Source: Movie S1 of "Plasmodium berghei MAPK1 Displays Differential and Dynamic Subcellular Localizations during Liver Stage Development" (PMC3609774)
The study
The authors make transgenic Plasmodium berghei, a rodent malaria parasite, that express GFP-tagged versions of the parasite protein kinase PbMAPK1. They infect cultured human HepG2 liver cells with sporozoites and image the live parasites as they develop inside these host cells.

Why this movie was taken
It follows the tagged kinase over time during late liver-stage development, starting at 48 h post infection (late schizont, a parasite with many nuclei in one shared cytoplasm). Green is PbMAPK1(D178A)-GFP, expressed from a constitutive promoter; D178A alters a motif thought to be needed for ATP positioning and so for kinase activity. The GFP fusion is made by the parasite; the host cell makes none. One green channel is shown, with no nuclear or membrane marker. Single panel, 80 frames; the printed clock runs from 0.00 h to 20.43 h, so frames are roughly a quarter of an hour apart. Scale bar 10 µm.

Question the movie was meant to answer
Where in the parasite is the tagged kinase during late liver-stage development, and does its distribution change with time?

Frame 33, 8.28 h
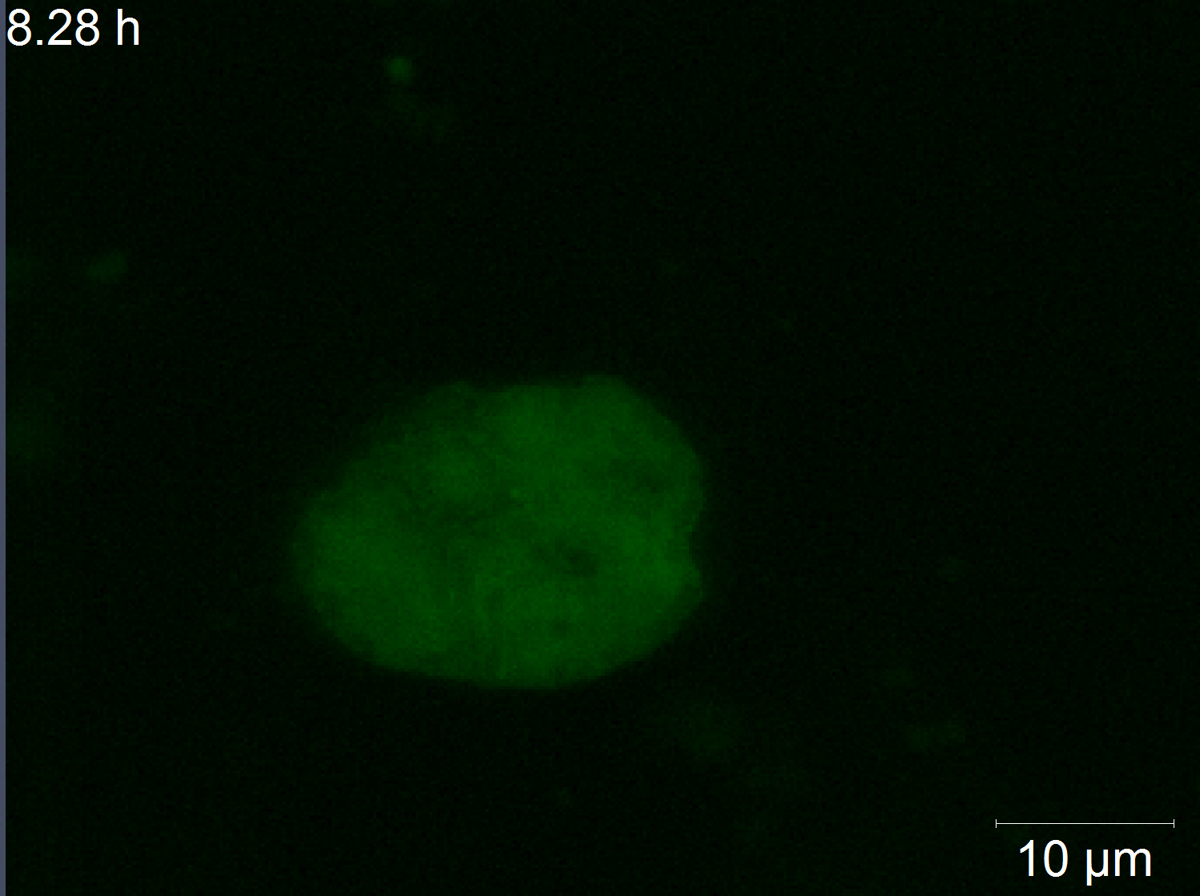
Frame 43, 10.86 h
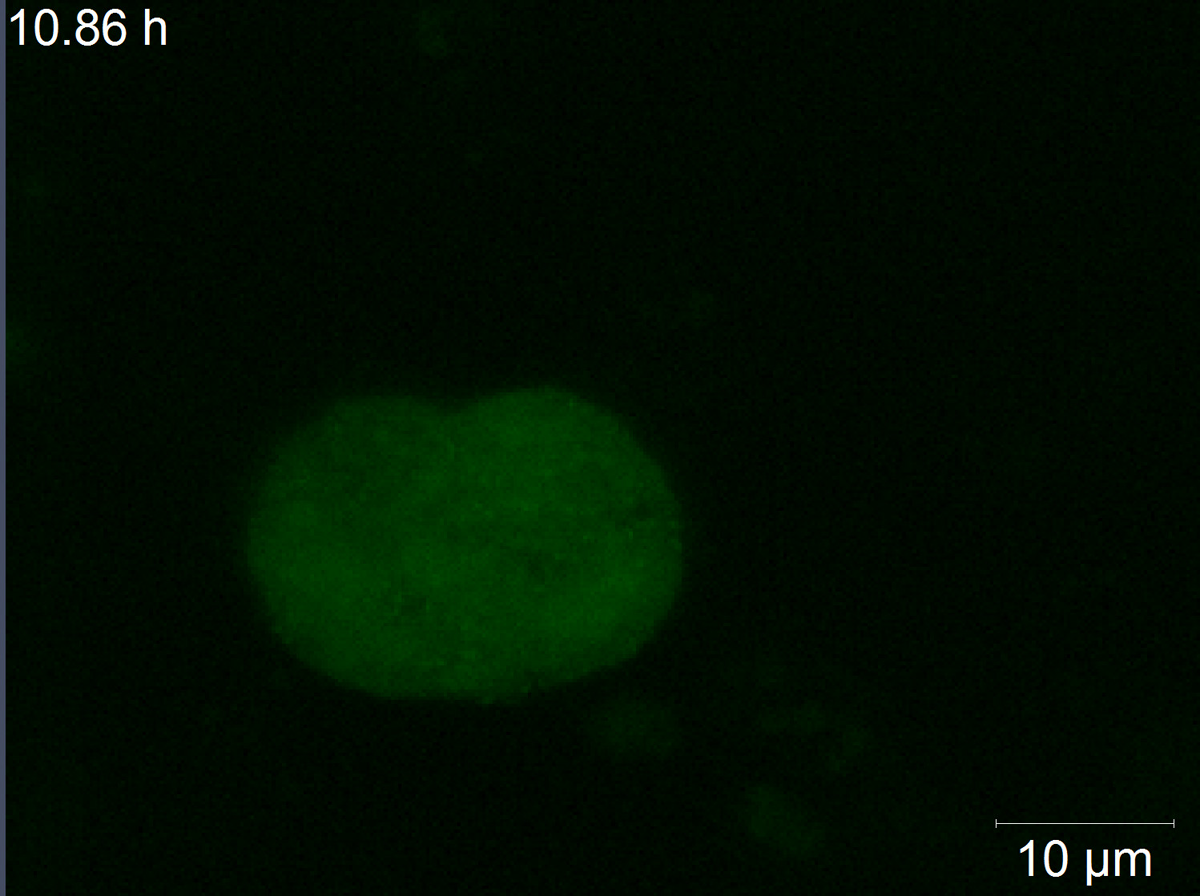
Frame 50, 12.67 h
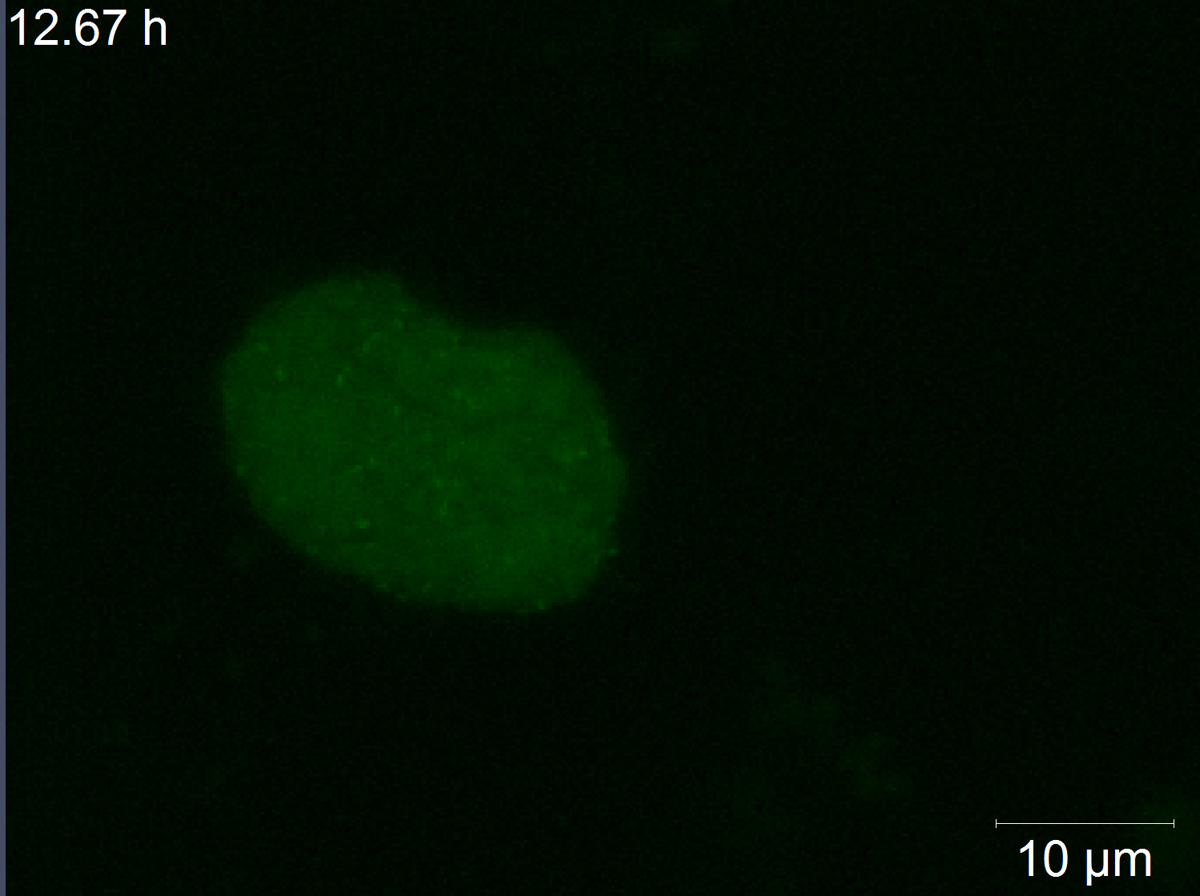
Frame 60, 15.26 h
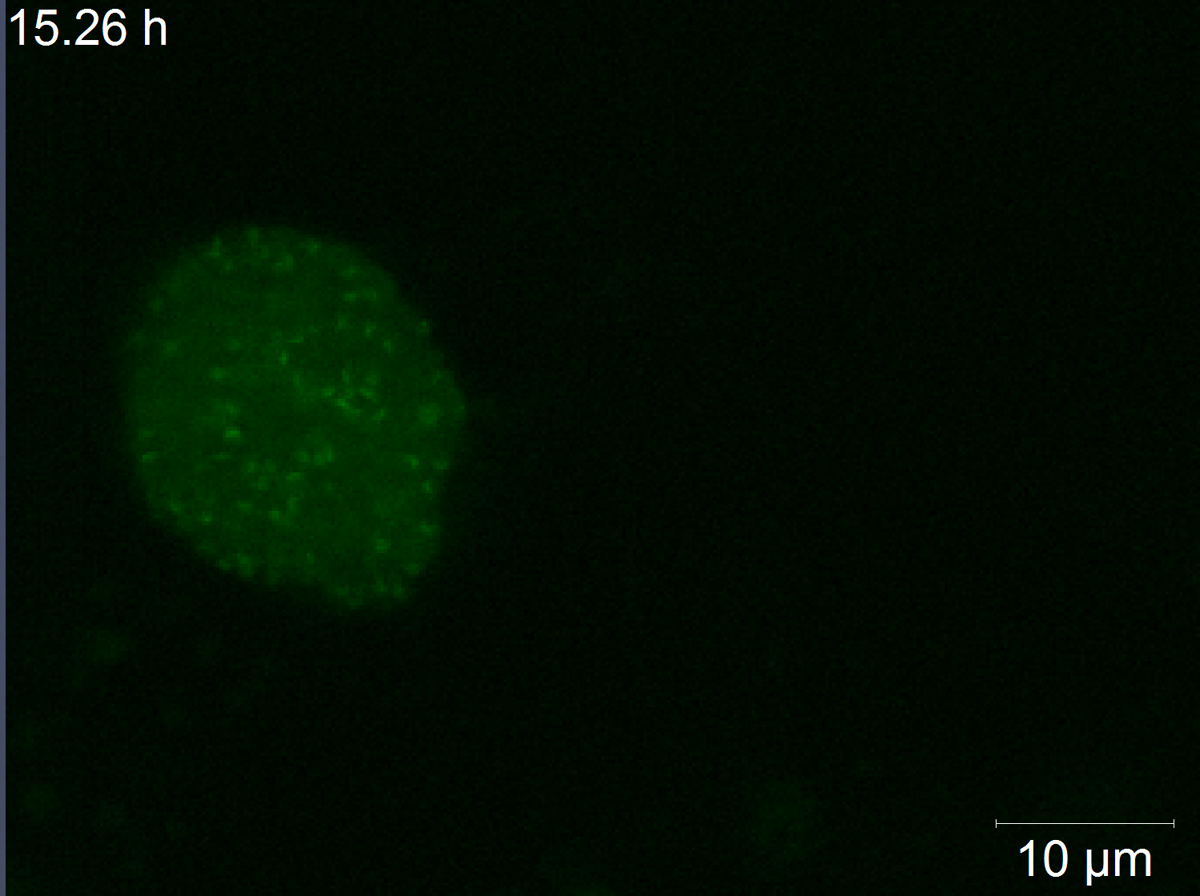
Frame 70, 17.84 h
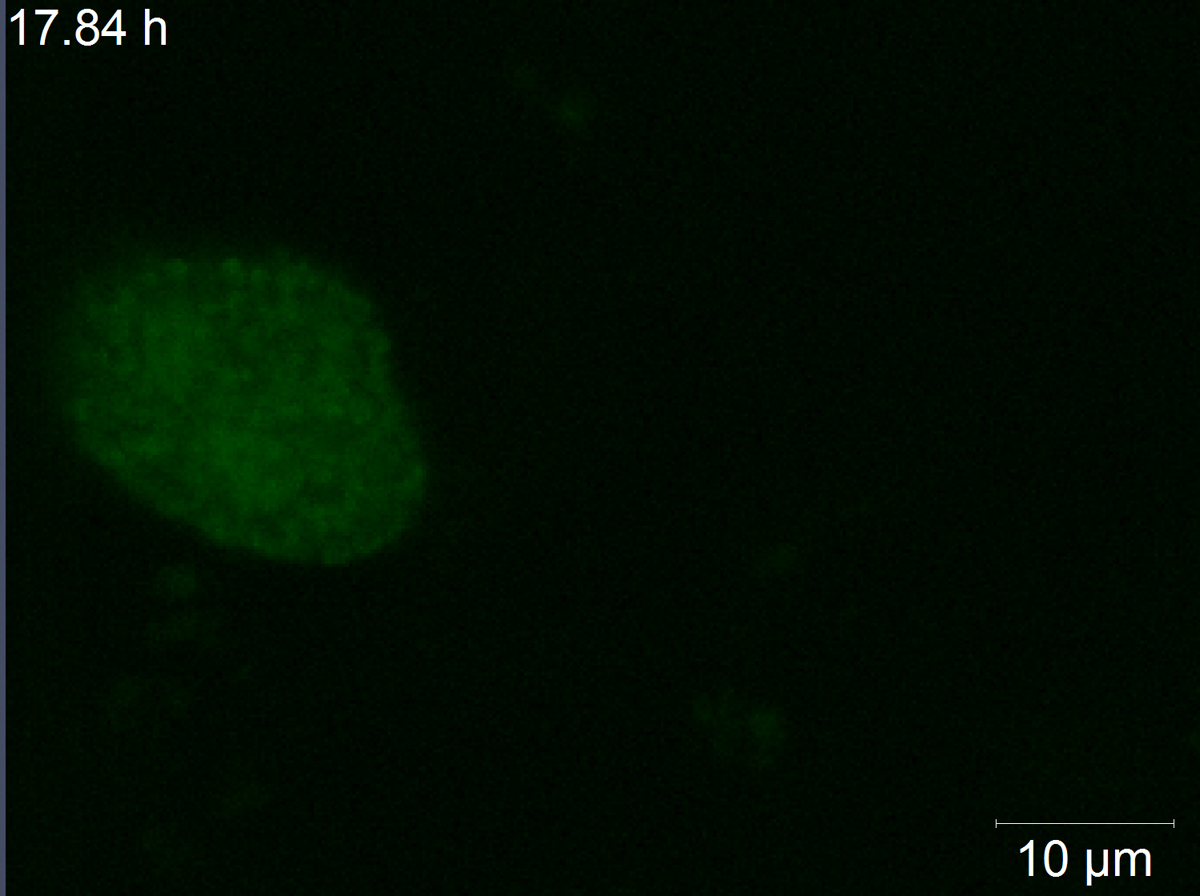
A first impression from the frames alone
A reversible episode of kinase recruitment: diffuse to about 60 dots and short bars, then diffuse again just before merozoite-sized beading. The frames show the D178A fusion dispersed for about 9 h, then in a few specks, then in many compact foci peaking near 15.3 h, then almost free of foci by 17.6 h while the section's total signal barely changes (notes). Because the promoter is constitutive, relocation is likelier than a burst of synthesis. Ordered rows, bar or comma shapes and reversal all argue against inert overexpression aggregates. Inference: a late-schizont structure exists, or can bind the kinase, only for a few hours between early infolding and subdivision. If D178A abolishes activity, this docking does not need the fusion's own catalysis and could depend on a non-catalytic part of the protein. Endogenous kinase could still help recruit the fusion.

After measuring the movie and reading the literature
Parasite kinase gathers in spots, then disperses
In one malaria parasite growing in a liver cell, a small part of a tagged kinase moves from an even spread into dozens of short bars and dots for about five hours and then looks spread out again as daughter parasites form, which the source paper already reports from this same movie.

Late in liver-stage growth the malaria parasite is one large cell with many nuclei, which folds its membrane inward and cuts itself into merozoites. This movie follows GFP-tagged, mutated MAPK1 through that change in one parasite and one optical plane. The tests that would settle mechanism (FRAP, a structure marker, GFP alone, time-lapse z-stacks, a knockout background) cannot be run here.

The central observation holds in 1 of 1 time-lapse. Foci above a 25% contrast cut number 0 in frames 34-40, 4-5 at about 12 h, 57 at 15.26 h, 15-19 at 16.3-17.3 h and 4-8 after 17.6 h. They are bars and dots about 0.7 x 0.5 um. Three details fail. The 9.0-9.6 h onset is not above earlier frames; a clear rise starts near 11-12 h. Section signal falls 21% by the peak and 30% by frame 69. Foci hold at most about 5.5% of the section's signal, so most kinase stays diffuse.

Blurring frame 60 can reach the late counts, but it erases dark texture that real late frames keep. That texture may be new daughter-cell structure, so defocus is unlikely but not excluded. The authors' z-stack shows the same bars and rings through another parasite at 54 hpi; it cannot test reversal.

The interpretation is largely the authors' own. They cite this movie for 'transient, comma-shaped structures' followed by a return to uniform cytosol, count 1.0 +/- 0.2 per nucleus in 8 parasites, and report the same time course without an intact D178 motif, activation motif or coiled coil. Endogenous tagging shows a weak version, and neither half of the protein forms foci, so inert aggregates are unlikely. The reader's idea that docking uses a non-catalytic part is half right: the paper infers that both domains are needed. That docking is independent of all kinase activity is untested here, since endogenous kinase is presumably present.

The structure remains unidentified. A 2022 review repeats the sequence and notes that no marker has been compared. The Toxoplasma orthologue docks at the apical cap through AC9; a link to the merozoite cortex is inference.

I first read late foci as lengthening. A further test went against this: aspect ratio rises (1.50 to 1.84) because foci narrow, not because they lengthen. Spreading along daughter cells is therefore poorly supported. Overall the finding is real, and already published with this movie.

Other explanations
1. Focus or plane drift makes the foci seem to vanish. For: single plane; blur alone lowers the counts to late-frame values. Against: dark texture, texture SD and edge width stay sharp in frames 69-73; still images of merozoites show filled cytoplasm. About 10% as the main cause.
2. Inert overexpression aggregates. For: strong promoter; GFP alone not shown at this stage in the figures opened. Against: weak endogenous-locus foci, 1.0 +/- 0.2 structures per nucleus, rings, two truncations without foci. About 3%.
3. The structure spreads into thin arcs along daughter cells instead of releasing the kinase. For: aspect ratio rises while counts fall, not reproduced by dimming or blur; blood schizonts show arcs. Against: the foci narrow without lengthening, which spreading does not predict; daughter-cell outlines could give the same shapes; liver merozoites look evenly filled. About 10% as a contributor.
4. Synthesis or degradation instead of relocation. For: signal falls 30%, which bleaching or drift could also give. Against: constitutive promoter; diffuse level almost steady (35-39 grey levels) in frames 51-73. About 10%.

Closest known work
Nearest: PMC3609774 (source, opened): same movie, same sequence, same conclusion about D178A. Left as new: only a per-frame count, the 5.5% estimate, and the narrowing of late foci, in one parasite.
PMC9560070 (review, opened): restates nuclear, then comma/ring, then uniform cytosolic for PbERK7 (= PbMAPK1) and says no marker such as the IMC has been compared.
PMC7275706 (opened, passages): the Toxoplasma orthologue ERK7 is held at the apical cap by scaffold AC9; other parasite, no transient liver-stage foci.
PMC4760376 (opened, passages): P. falciparum basal complex, a dynamic ring during daughter formation; MAPK1 not in the passages read.
PMC11708024 (opened, passages): PbIMC1g, cytosolic puncta then cortical in merozoites; blood stage.
PMC4200347 (opened, passages): stepwise alveolin recruitment.
PMC8822341 (abstract in search only): AC9:AC10:ERK7 complex.

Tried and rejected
Onset at 9.0-9.6 h: not above earlier frames. Constant total signal: falls 30%. Pure defocus: simulated, matches the late counts but not dark texture or SD. Pure dimming of foci: simulated, does not raise aspect ratio or keep dark texture. Lengthening of late foci, which I first read from the aspect ratio: rejected, since length is unchanged and only width falls. Small dim foci at onset as an explanation of the high late aspect ratio: not supported, onset foci are 1.51 in frames 44-50 (n = 26). Motion smear: no consistent gain in one orientation in frames 64-72, though scan streaks are visible. Literature naming the structure: none found in seven searches.

